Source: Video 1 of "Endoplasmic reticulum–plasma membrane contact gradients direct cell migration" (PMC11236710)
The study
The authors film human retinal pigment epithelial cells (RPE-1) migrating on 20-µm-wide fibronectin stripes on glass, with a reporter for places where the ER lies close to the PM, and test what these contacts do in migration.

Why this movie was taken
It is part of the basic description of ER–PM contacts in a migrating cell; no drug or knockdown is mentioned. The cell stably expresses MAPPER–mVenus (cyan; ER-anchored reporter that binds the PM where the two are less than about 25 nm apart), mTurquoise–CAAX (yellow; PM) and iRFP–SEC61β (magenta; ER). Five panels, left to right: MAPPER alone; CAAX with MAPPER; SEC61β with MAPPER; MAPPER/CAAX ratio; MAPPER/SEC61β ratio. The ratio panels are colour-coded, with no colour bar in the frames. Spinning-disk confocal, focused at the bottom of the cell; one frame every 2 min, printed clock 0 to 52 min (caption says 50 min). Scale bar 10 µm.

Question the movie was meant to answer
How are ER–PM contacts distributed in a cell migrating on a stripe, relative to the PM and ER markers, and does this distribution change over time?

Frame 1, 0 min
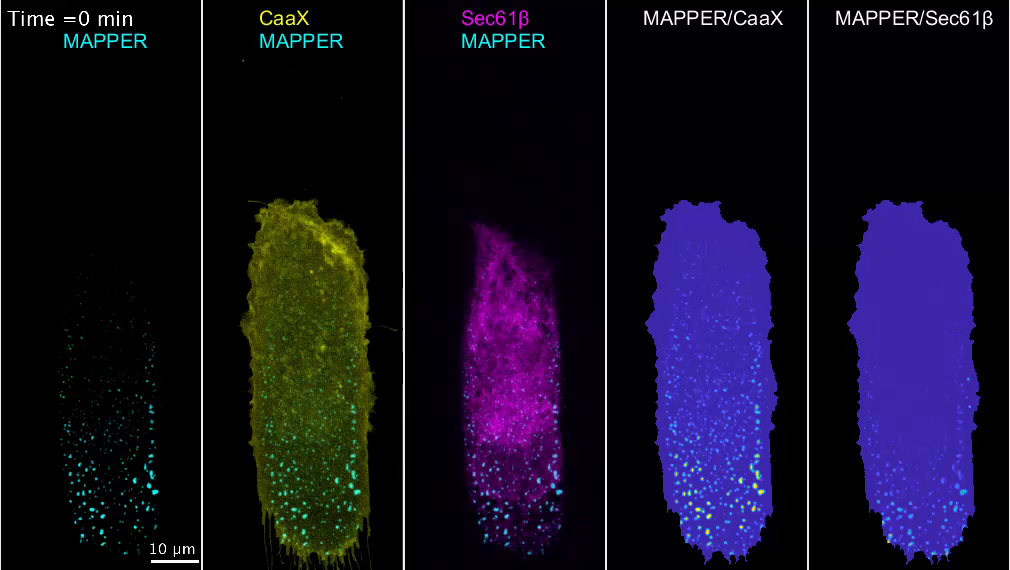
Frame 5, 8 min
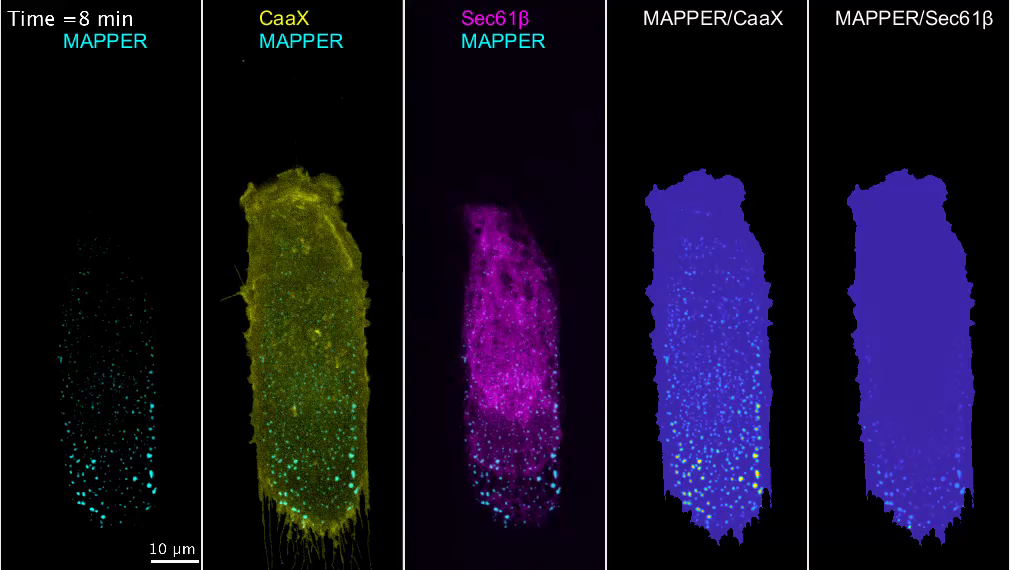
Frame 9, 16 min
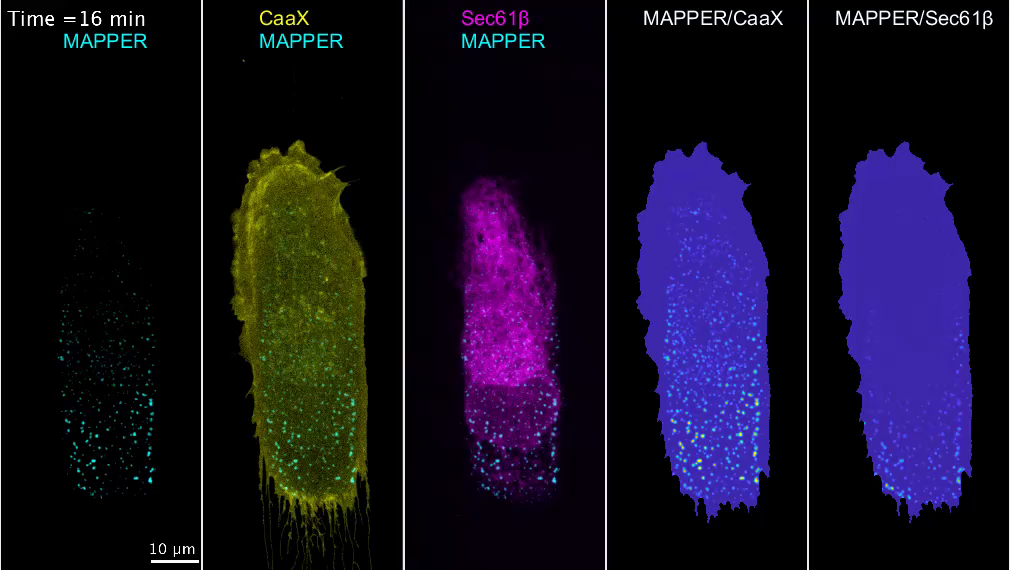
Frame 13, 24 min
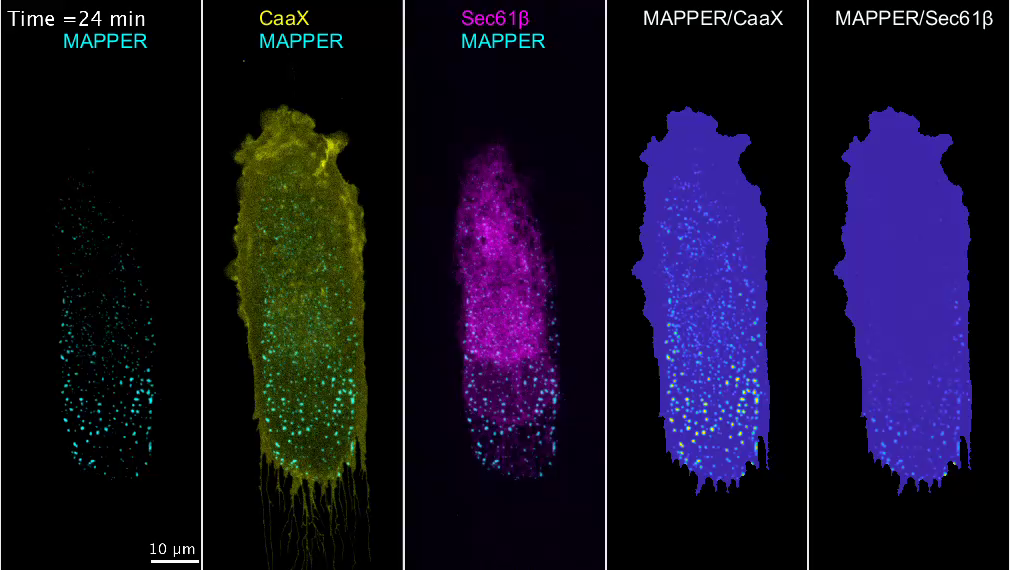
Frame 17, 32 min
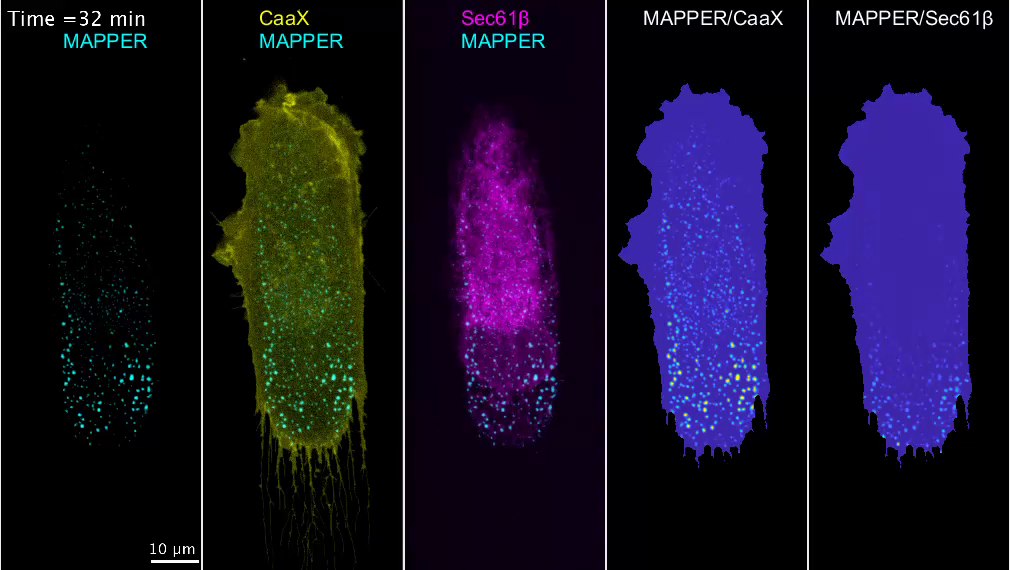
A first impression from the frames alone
The first contacts may form as a transverse row that stays fixed, then the contact front jumps forward. Seen in the enlarged CAAX ratio: from about 8 to 18 min a faint row of puncta runs roughly across the front, ahead of a sparser gap, and holds its place on the stripe. At about 20 min new faint puncta appear several micrometres ahead, next to the 18–20 min step of the ER tip. At 8 min the row lies close to the ER tip, so some faint contacts may form with little delay; this qualifies my earlier reading of a long lag, which rests on clear puncta. Inference: contacts may nucleate along a transverse structure such as an actin arc, an adhesion row or the base of a former ruffle, with ER steps setting the rhythm. The row is faint and judged by eye.

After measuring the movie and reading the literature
First contacts form a row, perhaps by chance
In one of two crawling cells checked, about eight faint new contacts between the internal membrane network and the cell surface appeared in a band across the front, stayed fixed on the glass and were overtaken about ten minutes later; this one band cannot be told from a chance grouping, and its cause was not tested.

First, what is not shown. The row is a single event in one of two cells, and no test places it clearly beyond chance. A scan aimed at the foremost contacts finds the row but gives p = 0.065-0.075, and the same scan detects an implanted row in only about a quarter of simulations. Other tests found nothing (p = 0.18 to 0.91), and 1 of 26 frames departs from a smooth density rise. In Video 6, the one independent cell, 0 of 29 frames do. So the row is neither established as a pattern nor excluded.

What is seen is real. Between 10 and 14 min, 4 to 8 faint contacts lie in a band about 6 µm ahead of the next dense contacts, with a sparse strip of 4-5 µm between. At 12 min the band is over seven times brighter than the strip. All 9 tracked puncta keep their place within 0.6 µm. Supplementary Video 5 is the same cell encoded separately and shows the same peak and valley, so compression did not make it. By 16-18 min the strip has filled. At 20 min contacts appear about 6 µm further on as the ER tip steps 2.8 µm, but intermediate ones were there at 18 min, so 'jump' overstates it.

The timing note holds: the row forms about 1 µm behind an ER tip that had paused at 4-8 min, so these contacts form with little delay. The strip behind held more ER than the row, so lack of ER does not explain it at this resolution.

The cause is untested. For an ER rhythm: contacts appear sooner where the ER tip dwelt longer (r = -0.36, p about 0.003, post hoc; -0.22 to -0.49 by ER threshold), and both visible pauses precede first contacts. Against: steps do not lock and there is no regular spacing. For a transverse structure: the bright CAAX band crossed the row position at 4 min. Against: it crossed the strip too and left no row there. No actin or adhesion marker was imaged.

The source paper reports stationary contacts and stochastic, short-lived front contacts; its kymographs follow the cell in 20 bins, too coarse for this. Dingsdale 2013 already described sudden junction formation near the leading edge beside actin and adhesions; the VAPA study described immobile ventral front contacts. What is left is one overtaken row, most simply a chance grouping. Raw, faster imaging of several cells, with actin or paxillin, would decide.

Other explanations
1. ER pauses set where first contacts form (about 25%). For: 2 of 2 visible pauses (y about 206 and 177) are followed by first contacts about 1 µm behind (y 210, 182); the dwell correlation. Against: n = 2, chosen after looking; the correlation shrinks to -0.22 at a lower ER threshold (-0.49 at a higher one) and is -0.43 and -0.23 in the rear and front halves; contact and ER steps do not lock (r = 0.01, -0.05, -0.53, 0.43, 0.40, 0.34 at lags 0-10 min, best uncorrected p = 0.037); no excess periodicity (p = 0.95).
2. Nucleation on an actin arc, adhesion row or former ruffle base (about 10%). For: the bright CAAX band lay at y 208 at 4 min, where the row formed by 8-10 min; published proximity of front junctions to actin and adhesions (PMC3632088, PMC10917420). Against: the band passed steadily through the gap and beyond (224, 216, 208, 201, 197 ... 176), and most places it passed gained no row. The needed test, actin or adhesion co-imaging, cannot be run here.
3. Codec, colour-map or drift artefact (about 2%). Against: same valley in the separately encoded Video 5; small drift.
4. ER missing or membrane lifted in the gap (about 3%). ER is present and CAAX flat across it at 12 min; a nanometre-scale lift cannot be excluded.

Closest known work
Nearest: PMC3632088 (opened), Dingsdale 2013. Junctions in migrating PANC-1 cells form near the leading edge by 'saltatory formation' (sudden appearance, no sliding), behind a zone largely free of puncta, mostly <0.5 µm from the inner actin layer, near focal adhesions, concentrated where ER density falls. Same: sudden new contacts as a frontal group near the ER edge. Differs: STIM1 or induced linkers; 'saltatory' refers to single junctions. Left as new: only the overtaken row with a gap behind it, 1 event in 1 cell.
PMC10917420 (opened by keyword), VAPA 2024. Ventral MAPPER foci at the front barely move, usually persist more than 10 min and are anchored to focal adhesions; these cells have transverse actin arcs and protrusion-retraction waves about every 15 min. Same: fixed ventral front contacts. Differs: no row or stepped contact front in the passages read.
PMC11236710 (source, opened): stationary contacts, stochastic at the front.
PMC13537348, PMC11927589, PMC4785603: search hits only, not opened.

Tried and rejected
Codec or colour-map artefact (same cell in Video 5). Drift. Missing ER in the gap. Regular 6-7 µm step spacing suggested by the kymograph in a check: no excess power (p = 0.95). Step locking between ER tip and contact front. A plain binomial row-versus-gap test gave p = 0.006 at 12 min, but with windows picked after looking and 0.12-0.55 in the other frames; not relied on. Video 6 kymographs failed or were uninformative, so that cell rests on spot counts. Video 5 spot counts were too low at the threshold used; band intensities were used instead. Videos 2, 3, 4, 7, 8 not opened: 12-min sampling, 3D collagen, no MAPPER, or cryo-ET renderings.

